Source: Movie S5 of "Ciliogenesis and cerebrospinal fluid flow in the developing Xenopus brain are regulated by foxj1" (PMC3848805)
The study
The authors map where cilia form in the brain of Xenopus laevis tadpoles, film the movement of cerebrospinal fluid in the ventricles, and test the role of the cilia-related gene foxj1 by knocking it down.

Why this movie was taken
It is part of the basic description of fluid in the fourth (hindbrain) ventricle. The animal is an untreated, anaesthetised control at stage 46, injected in this ventricle with 1 µm fluorescent beads. Colour is time, not different labels: each frame overlays 20 consecutive raw frames, coded from red (earlier) to green (the bead's current position). Anterior (a) is left, posterior (p) right. The inset is a drawn cross section of the ventricle, dorsal (d) up, ventral (v) down; its red line marks the focal plane, which the operator moves in five steps from dorsal to ventral. The clock is in seconds and the movie plays in real time. No scale bar is visible; the frame rate for this movie is not stated separately.

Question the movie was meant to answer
How, if at all, do beads move in the fourth ventricle, and does this depend on depth?

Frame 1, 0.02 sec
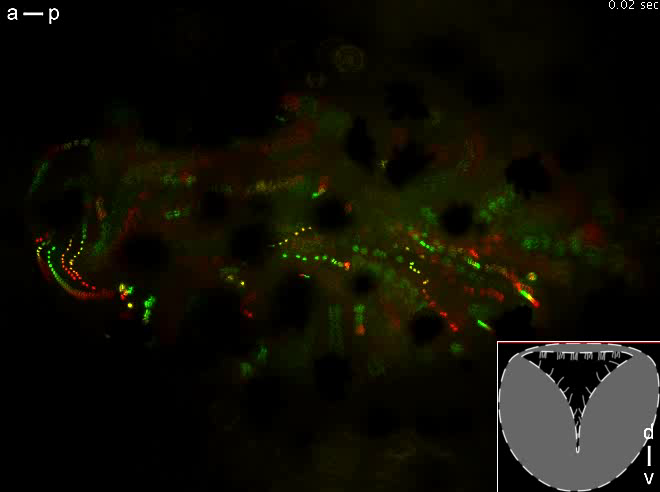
The fourth ventricle is the fluid-filled cavity of the hindbrain, V-shaped in cross section under a thin, broad roof. The drawing places tufts of cilia on the roof cells and single cilia on the walls. In other ciliated brain ventricles, coordinated beating drags nearby fluid along, and secretion and pulsation also move it. The inert 1 µm beads report fluid movement; anaesthesia limits body movement but need not remove the heartbeat. Stepping the focus ventrally will test whether transport changes with distance from the roof.

The focus now sits at the roof, and the fluid there is already moving. Many beads leave ordered trails of successive positions, too directed for Brownian motion alone. Near the midline, one bead's earliest position is posterior and its later ones anterior, with wider gaps as it advances, so it apparently speeds up or enters faster fluid. Another bead runs obliquely anteriorward toward the midline. At the anterior end trails curve, as if the wall deflects the stream, though a full return loop is not yet shown. Other trails are short or blurred, so flow is uneven or beads lie out of focus. Dark patches are probably pigment cells hiding beads beneath. Roof cilia are a plausible motor, but neither their beating nor a pulse is resolved here.

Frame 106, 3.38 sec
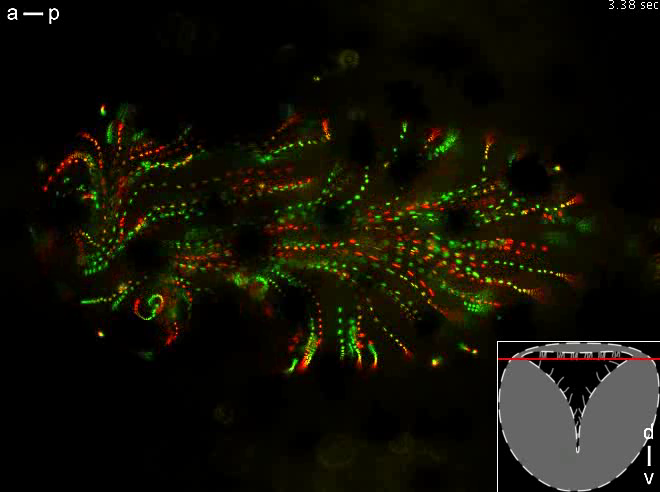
Just beneath the roof, the fluid forms one coherent stream. Beads enter from the sides and posterior end of the ventricle, converge on the midline and run anteriorward. Their spacing is tight at the edges and wider toward the middle, so fluid near the margins is slower, as expected from wall drag. The drawing now puts the focus at the tips of the roof cilia, so the richer pattern reflects focus reaching this layer, not flow switching on.

At the anterior end the stream turns sideways, and one bead curls through most of a circle, so local eddies do form, extending the earlier hint of deflection. Several marginal beads start blurred and then sharpen, probably because fluid rises along the walls to replace what leaves, implying a deeper return flow.

The trails show no obvious reversal, which fits steady ciliary propulsion better than to-and-fro pulsation alone. The cilia themselves remain unresolved, so deeper planes must test this.

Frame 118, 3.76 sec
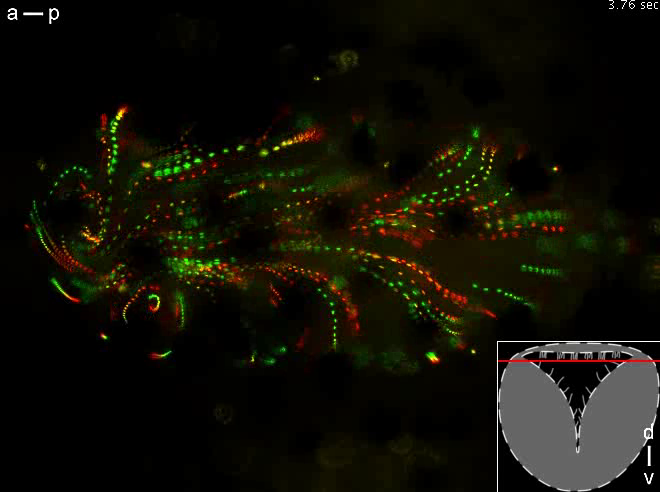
The fluid just beneath the roof keeps a steady circulation, with individual beads replaced but their routes preserved. A batch of beads that lay at the posterolateral margin has swept along one curved path to the midline and anteriorward, covering roughly a third of the visible ventricle in about 0.4 s, while later beads enter from the margins along similar curves. With no reversal or common pause, continuous drive, probably by roof cilia, remains favoured over pulsation alone.

At the anterior end, beads from one side run to the midline, swing along the front wall and curl back outward. This refines my earlier reading: the stream turning sideways there was partly lateral inflow feeding a recirculating eddy. The smaller whorl across the midline also persists, so the chamber's shape or local cilia probably anchor it.

Fewer trails and some blurred beads probably reflect uneven bead supply and a slightly more ventral focus, not weaker flow.

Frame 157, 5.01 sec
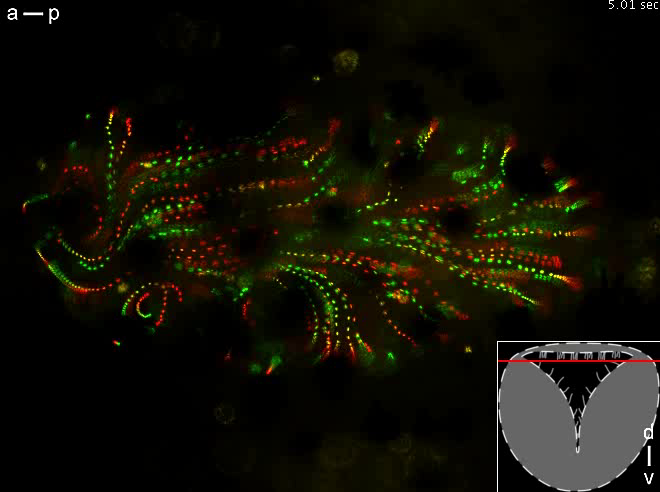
The fluid beneath the roof keeps the same circulation while a fresh load of beads passes through it. A cluster rises into focus along one posterolateral margin, fans inward and merges into the midline stream within about half a second. Others follow from the opposite side and posterior end. Because the drawn focal plane has not moved, the earlier thinning of trails was probably uneven bead supply, not a more ventral focus as I suggested.

Beads keep appearing blurred around the lateral and posterior edges, then sharpen as they move in, so inflow from below seems widespread, strengthening the case for a deeper return path. At the anterior end the two whorls persist and appear to turn in opposite senses, as expected if the midline stream strikes the front wall and splits.

This interval probably spans more than one heartbeat, yet bead spacing shows no shared surge or reversal. Steady propulsion, probably by roof cilia, fits best, though the cilia remain unseen.

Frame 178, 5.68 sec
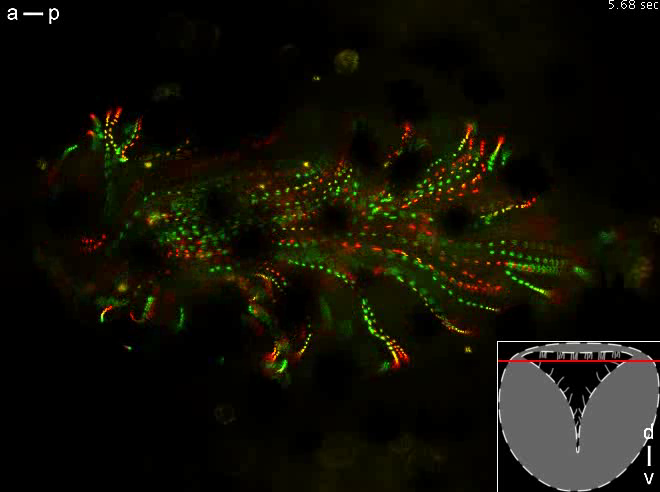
The fluid beneath the roof keeps converging on the midline and running anteriorward, fed by new inflow. The batch that was curving in from the lateral margin joins the stream and passes on. Just posterior to its entry route, a few beads sharpen into focus, then run inward almost in file with widening gaps, as if leaving slow wall fluid for faster flow. Near-repeat paths suggest that anatomy and steady drive set the route, though the cilia remain unseen.

At the anterior end, beads also enter from the lateral margin, while one trail curves around the front and back toward the midline, supporting a recirculating whorl there. The opposite, smaller whorl now carries only short, partly blurred trails. Midline trails also become faint before the front wall. Some fluid may therefore sink here, completing the suspected deeper return, but a gap in bead supply could look the same. No common reversal appears.

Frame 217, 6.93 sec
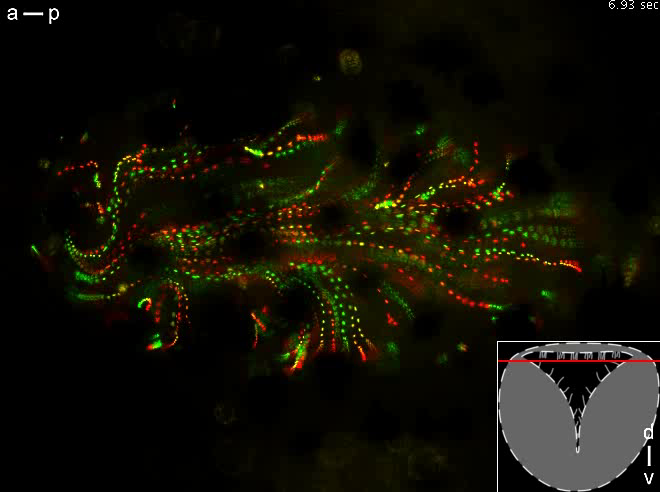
The fluid beneath the roof is still circulating by the same routes, and a dense load of beads has just passed through it. Beads enter from both lateral margins and the posterior end, then bend side by side into the midline stream without visibly crossing or mixing, as expected where viscosity dominates at this small scale. By the end the trails thin again while keeping their shape and direction, so bead supply fluctuated rather than the drive.

At the anterior end, the larger whorl is now followed through most of a circuit in under a second. Beads run from the lateral margin to the midline, turn along the front wall and sweep back outward. The smaller opposite whorl also carries tight curls again. Clear trails now extend farther toward the front wall, so the earlier fading there is weaker evidence for sinking, although some beads still blur there.

No shared stall or reversal appears, which continues to favour steady propulsion, probably by the unresolved roof cilia.

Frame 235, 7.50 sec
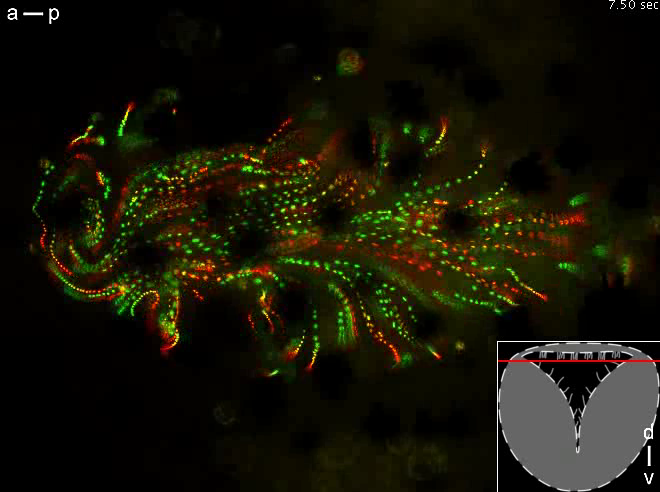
The fluid beneath the roof keeps its steady anteriorward stream, while a dense new load of beads shows how the front eddies close. Beads from one lateral margin spread as near-parallel files across that half of the stream, revealing moving fluid where trails had been sparse. Along the front wall beads run outward, and at the lateral corner others bend posteriorly and back inward, supplying the missing arc of the larger whorl, though different beads trace its parts.

Across the midline, one bead can be followed around a tight, nearly complete loop in about half a second, turning in the opposite sense. This firms up the counter-rotating pair, so some fluid is retained and recirculated at this depth rather than leaving at once. Yet beads still enter from the margins, partly blurred at first, so a matching outflow, probably deeper, is still needed.

Routes persist without shared reversal, consistent with continuous drive, probably by roof cilia that remain unresolved.

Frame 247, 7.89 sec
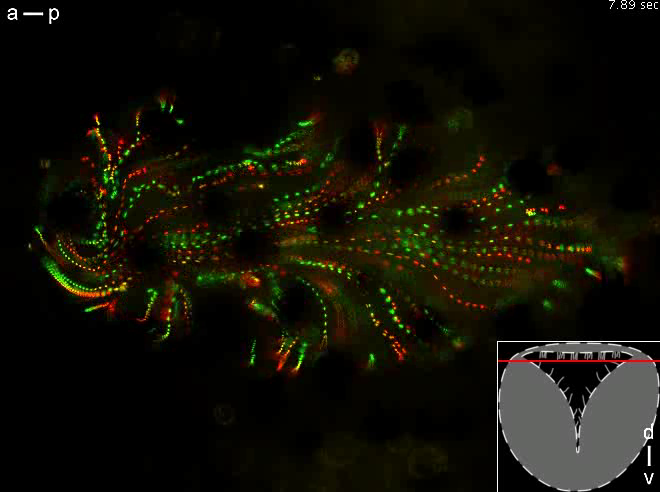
The fluid beneath the roof keeps converging anteriorward as the dense batch of beads clears from the anterolateral half, leaving sparser trails on unchanged routes. The last beads of these files reach the front and bend across toward the midline, side by side with fresh inflow from the anterolateral margin. The joined flow then sweeps outward along the front wall as a tight bundle of arcs. The larger whorl is thus fed both by the lateral part of the main stream and by local inflow, which refines my idea of a midline stream simply striking the wall and splitting.

Across the midline, one bead curls outward, around and back toward the stream in about 0.4 s, confirming that the small, opposite whorl persists.

A bead in the stream's lateral half holds its position while neighbours pass, so it is probably stuck to tissue. Its stillness argues that the trails reflect fluid movement rather than tissue drift. Continuous drive, probably by the unresolved roof cilia, still fits.

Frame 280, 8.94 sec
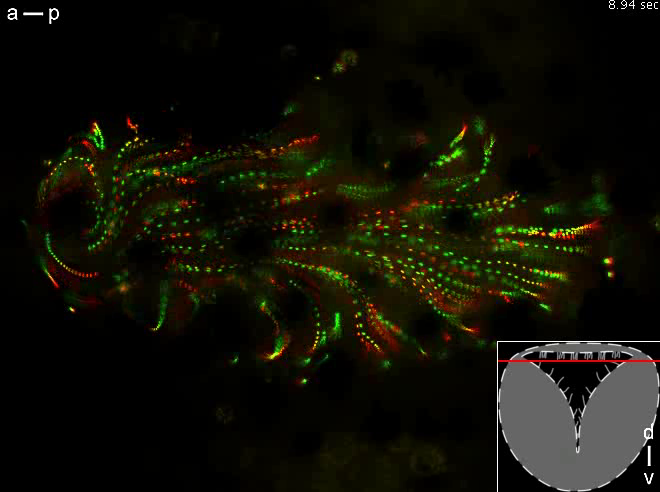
The fluid beneath the roof keeps its circulation while a new dense bead load labels the posterior half. Beads enter around the posterior end and both posterolateral margins, some as blurred streaks that sharpen, and fan into the midline stream. They do not pile up there: their spacing widens, so the converging fluid speeds up. Blurred beads travelling the same way among sharp ones suggest that this stream extends beyond the focal plane.

The bundle that was sweeping outward along the front wall reaches the lateral corner within about 0.4 s and bends posteriorly. Arcs then nearly encircle a dark patch, linking wall, corner and midline. The larger whorl is thus a near-closed loop, still joined by files from the lateral stream. The opposite whorl shows no clear loop now, probably because few beads sample it.

No shared reversal appears, consistent with steady propulsion, probably by the unseen roof cilia.

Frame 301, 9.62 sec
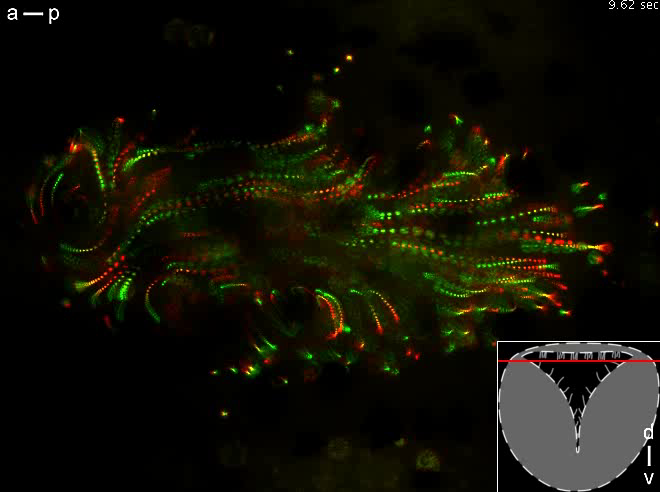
The fluid keeps its converging, anteriorward flow, but the plane being sampled is probably starting to change. Immobile beads in the tissue beside the ventricle, blurred before, are now sharp, which moving fluid cannot explain, so focus has shifted slightly, probably ventrally, although the drawing has not updated. An unchanged drawing therefore does not guarantee a fixed focus, which weakens my earlier use of it to attribute sparse trails to bead supply.

The densely labelled midline stream first passes on anteriorly, then leaves a sparse, hazy centre. Beads still fan in from the posterior end and both sides, but by the end the gaps between successive bead positions have closed to roughly two-thirds of their earlier width or less, and not only at the margins. Because a trail still represents the same time, this fluid is slower than the layer just above, as expected if the drive lies at the roof. More short trails mark the lateral margin, probably beads rising there. The emptier centre reflects refocusing or uneven bead supply rather than a stalled stream.

At the front, arcs of the larger whorl persist, while one long file runs obliquely across the midline. No shared reversal appears; roof cilia remain the likely, unseen motor.

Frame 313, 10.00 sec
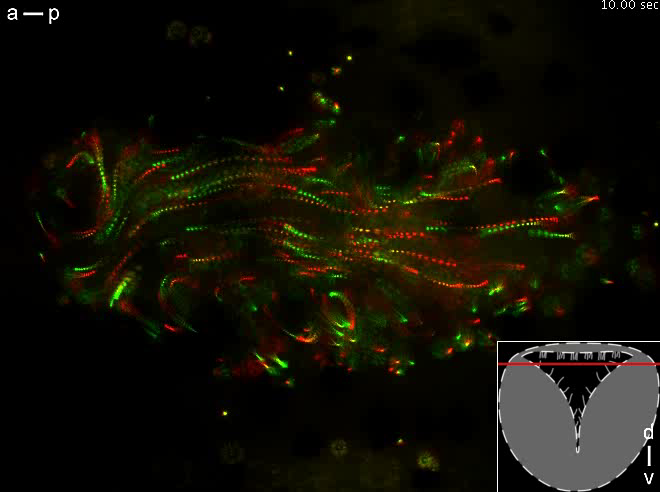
The fluid slightly deeper under the roof still converges on the midline and runs anteriorward, so the focus has not yet reached the main return flow. The drawn plane has now stepped slightly ventrally, which supports the earlier reading of a focus shift.

The bead batch that was fanning in from the posterior end passes through the convergence zone and travels anteriorly as nearly parallel files, refilling the centre that looked empty 0.4 s earlier. That gap was therefore not a stalled stream. Behind the batch the posterior half thins, leaving short, partly blurred trails at its margins, where beads probably still rise along the walls. The fluid here advances at only about half the speed it had nearer the roof, judged from the gaps between successive bead positions, so the drag from the roof clearly weakens over a short depth.

At one lateral margin, beads run inward and then hook around sharply, suggesting a small side eddy, though no single bead clearly completes it. The large front whorl persists. No shared reversal appears, which still fits continuous drive by unseen roof cilia.

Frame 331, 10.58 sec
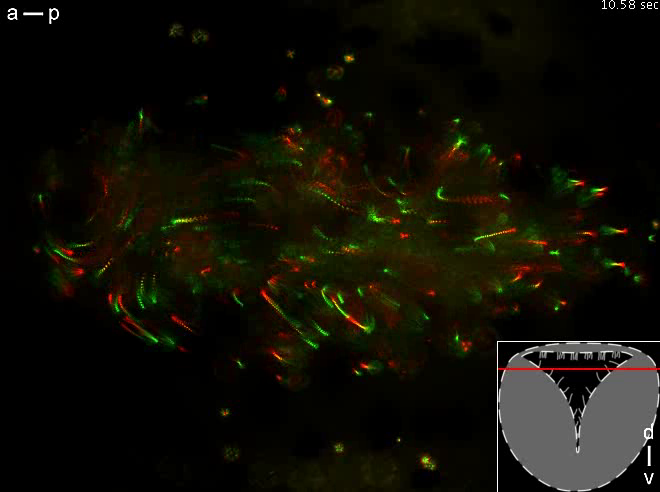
The fluid deeper under the roof now shows the return flow inferred earlier. As the drawn plane steps ventrally and the immobile tissue beads defocus, confirming the refocus, beads along one lateral margin run obliquely outward and posteriorly, opposite to the dorsal stream. One bead can be followed inward through a hairpin and then back outward and posteriorly within about half a second. This settles the side eddy that no single bead had clearly shown, and more anterior beads beside it take similar outward paths.

The midline stream loses its long, widely spaced trails. Beads remaining there still move mostly anteriorward, but many in shorter, tighter steps, so flow probably weakens with distance from the roof; beads leaving focus could also shorten trails. Beads at the posterior end still head anteriorward.

The turn appears while focus changes, so it is probably spatial rather than a reversal in time. Driven roof fluid must be balanced by such backflow, although single wall cilia at this depth could contribute; neither type is resolved.

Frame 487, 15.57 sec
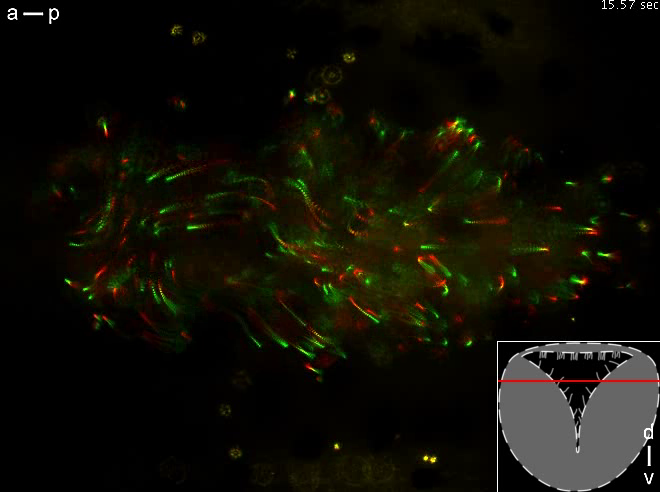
The fluid deeper in the ventricle sustains backflow alongside anteriorward flow. As the drawn focus moves farther ventrally and then holds, successive beads keep running outward and posteriorly along the same lateral margin. Lasting almost 5 s and several bead turnovers, this return is a stable part of the circulation, not a brief reversal, which supports the earlier spatial reading.

The other half, like the midline, carries beads obliquely outward and anteriorly, then toward the front, where curved trails show recirculation continuing at this depth. Beads at the posterior end still enter anteriorward. The split into one posteriorward and one anteriorward side need not mean that the brain is asymmetric: a slightly tilted animal would let the flat focal plane cut the return layer on one side and the roof layer on the other. Many central trails are short or hooked, as expected where opposing flows shear past each other, though beads crossing the focal plane could look similar. Tight turns in the posterior half, some near the opposite margin, come and go, so these eddies are less certain.

Roof-driven fluid returning ventrally probably explains the pattern; single wall cilia may shape it, but remain unseen.

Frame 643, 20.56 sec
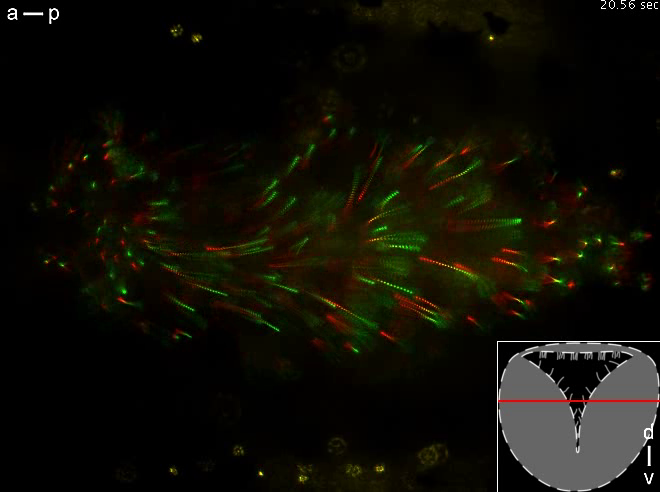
The deeper fluid now forms a broad return stream, almost a mirror image of the dorsal one: beads leave the front end and midline, run posteriorly and fan outward toward both walls. The mixed, hooked trails give way to this pattern within about a second, as immobile tissue beads change focus, and it then persists for over 2 s. This points to a change of depth rather than a reversal in time.

The gaps between successive bead positions are only about 40% of those just beneath the roof, so the return is slower than the roof stream, as expected if a thin, fast, driven layer is balanced by a thicker, slower one. It is also not confined to the walls, as the middle level had suggested.

At the front, short trails part from one another: some run to the front wall, others posteriorly or to the sides. Fluid can spread like this only if it arrives from another level, so it probably sinks there. Many beads blur as they spread outward, probably because they rise along the diverging walls; in other Xenopus larvae, beads near the floor of this ventricle spread sideways, and beads rise along its walls (PMC3350447). Roof cilia could drive this whole overturning loop, but wall cilia may contribute; neither is resolved.

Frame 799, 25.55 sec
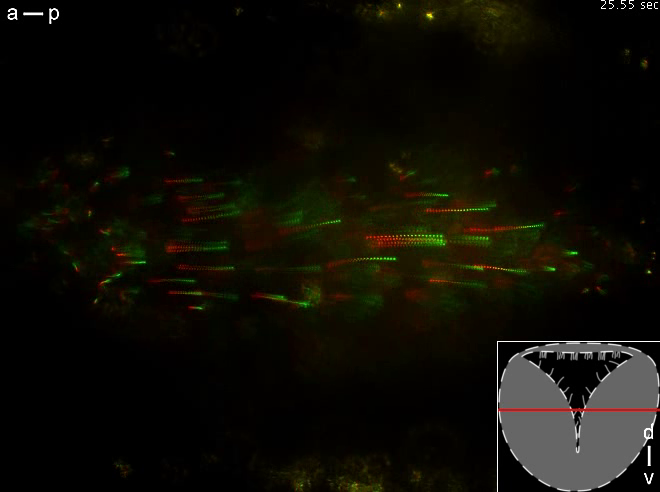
The deeper fluid continues to flow posteriorly, but toward the narrow keel of the ventricle the return stream straightens. The fanning pattern holds for more than 3 s longer through several bead turnovers, then changes within about a second as the drawn focus steps ventrally and the immobile tissue beads change focus. This again points to depth, not time. Beads now run in nearly parallel files within a narrower band, probably because the converging walls leave little room for sideways spread and most outward, rising flow lies above.

Bead spacing is generally widest near the midline and tighter toward the margins, as in a channel slowed by its walls, and it stays well below that of the roof stream. This profile does not rule out help from cilia below: in roof-free explants from the same study, beads still move posteriorly over the floor midline and hindbrain walls. Those cilia and the roof probably push the same loop.

Before the refocus, beads at the posterior tip run anteriorward and meet the return stream head-on, so fluid probably rises where they converge. At the front, short trails still part toward the front wall and posteriorly, where fluid probably descends.

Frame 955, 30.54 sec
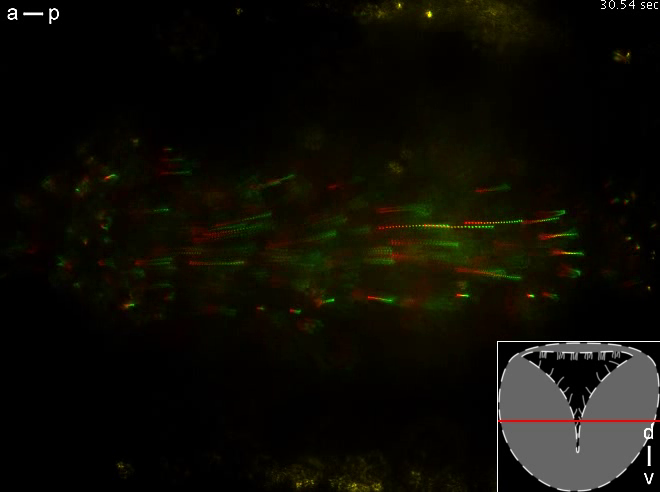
The deepest fluid sampled still runs posteriorly, so the return stream extends toward the keel. As the drawn focus steps ventrally and then holds for more than 2 s, successive beads keep the same direction without a shared reversal. Midline beads make the longest runs, whereas those along one lateral margin take short, tight steps, supporting wall drag. Several of these marginal beads also jerk sideways or whirl in a small loop while midline beads stay smooth, so something at the wall probably stirs them; beating wall cilia would do this, but none is resolved. Many blurred trails run parallel to sharp ones, so the return stream is probably thick rather than a thin sheet.

The moving band has not clearly narrowed, although the drawing puts the focus at a slender slit. My earlier link between straighter flow and converging walls is therefore weaker; the drawing is schematic, and blurred beads may lie above focus.

Trails shorten toward the posterior end, where fluid probably slows and rises. At the front, beads still part, some toward the front wall and the rest posteriorly, which fits descent. An overturning loop remains likely, but vertical movement is inferred.

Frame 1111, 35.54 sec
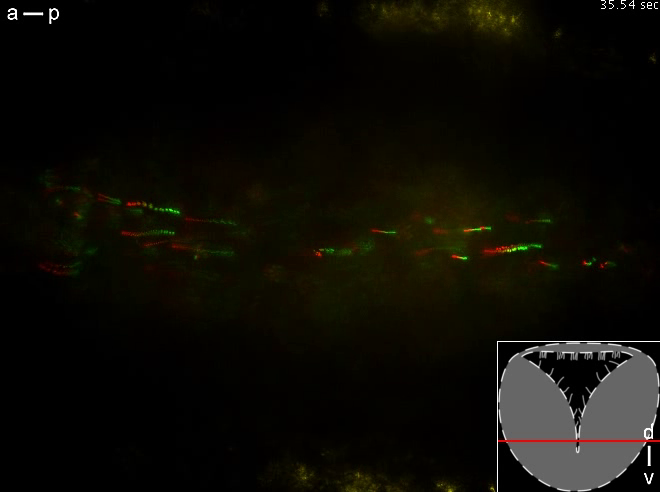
The fluid in the keel of the ventricle still moves posteriorly, so the return stream reaches the deepest level sampled but is weaker there. For almost 2 s, beads keep their steady, parallel course. As focus then moves ventrally, with a brief shift of the tissue beads, the long trails give way within about a second to few, mostly shorter ones, advancing at roughly half the speed of the level above. They now occupy a narrow midline band, unlike at the previous level, which supports the converging-wall idea. Friction from two close walls probably slows this fluid, and a slit holds fewer beads, though beads leaving focus also shorten trails.

Near the front, beads run posteriorly and some angle toward the midline, consistent with descending fluid feeding the keel. Some beads wobble, and one hooks round before moving on, while others stay smooth, so whole-tissue shaking alone cannot explain it. Nearby wall or floor cilia are the likeliest cause, as these drive posteriorward flow in roof-free explants from the same study; here they are not resolved. With no shared reversal, an overturning loop remains the likeliest explanation, driven from the roof and probably helped from below.

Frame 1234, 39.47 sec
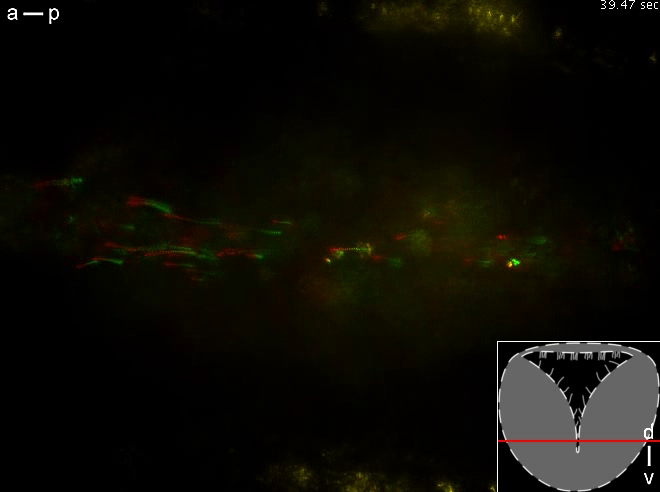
The keel fluid keeps moving posteriorly for almost 4 s at an unchanged drawn depth. As beads are replaced they keep to the same narrow midline band, and single beads can be followed far along it, so the weaker deep flow is sustained rather than the tail of a passing surge. They run fastest near the front and slow to about half that speed posteriorly, perhaps because some fluid rises out of the keel on the way.

By the end, one bead in the posterior half travels posteriorly, stops abruptly and jiggles on the spot for about the last half second, while neighbours pass it. Farther forward, beads swing through small arcs at a fixed place, and others zigzag as they advance. Because fluid beside them still flows, this is not stagnation. The halted beads have probably touched a wall or cilium, and beating cilia would explain the arcs; in other Xenopus larvae, beads stuck to ventricle cilia have revealed their movement (PMC3350447). Brownian motion alone would not stop a moving bead.

Across the depths, anteriorward roof flow above posteriorward return flow fits overturning driven by roof cilia, probably helped by cilia below, but neither cilia nor vertical paths are resolved. Testing the motor requires ciliary disruption, such as foxj1 knockdown.

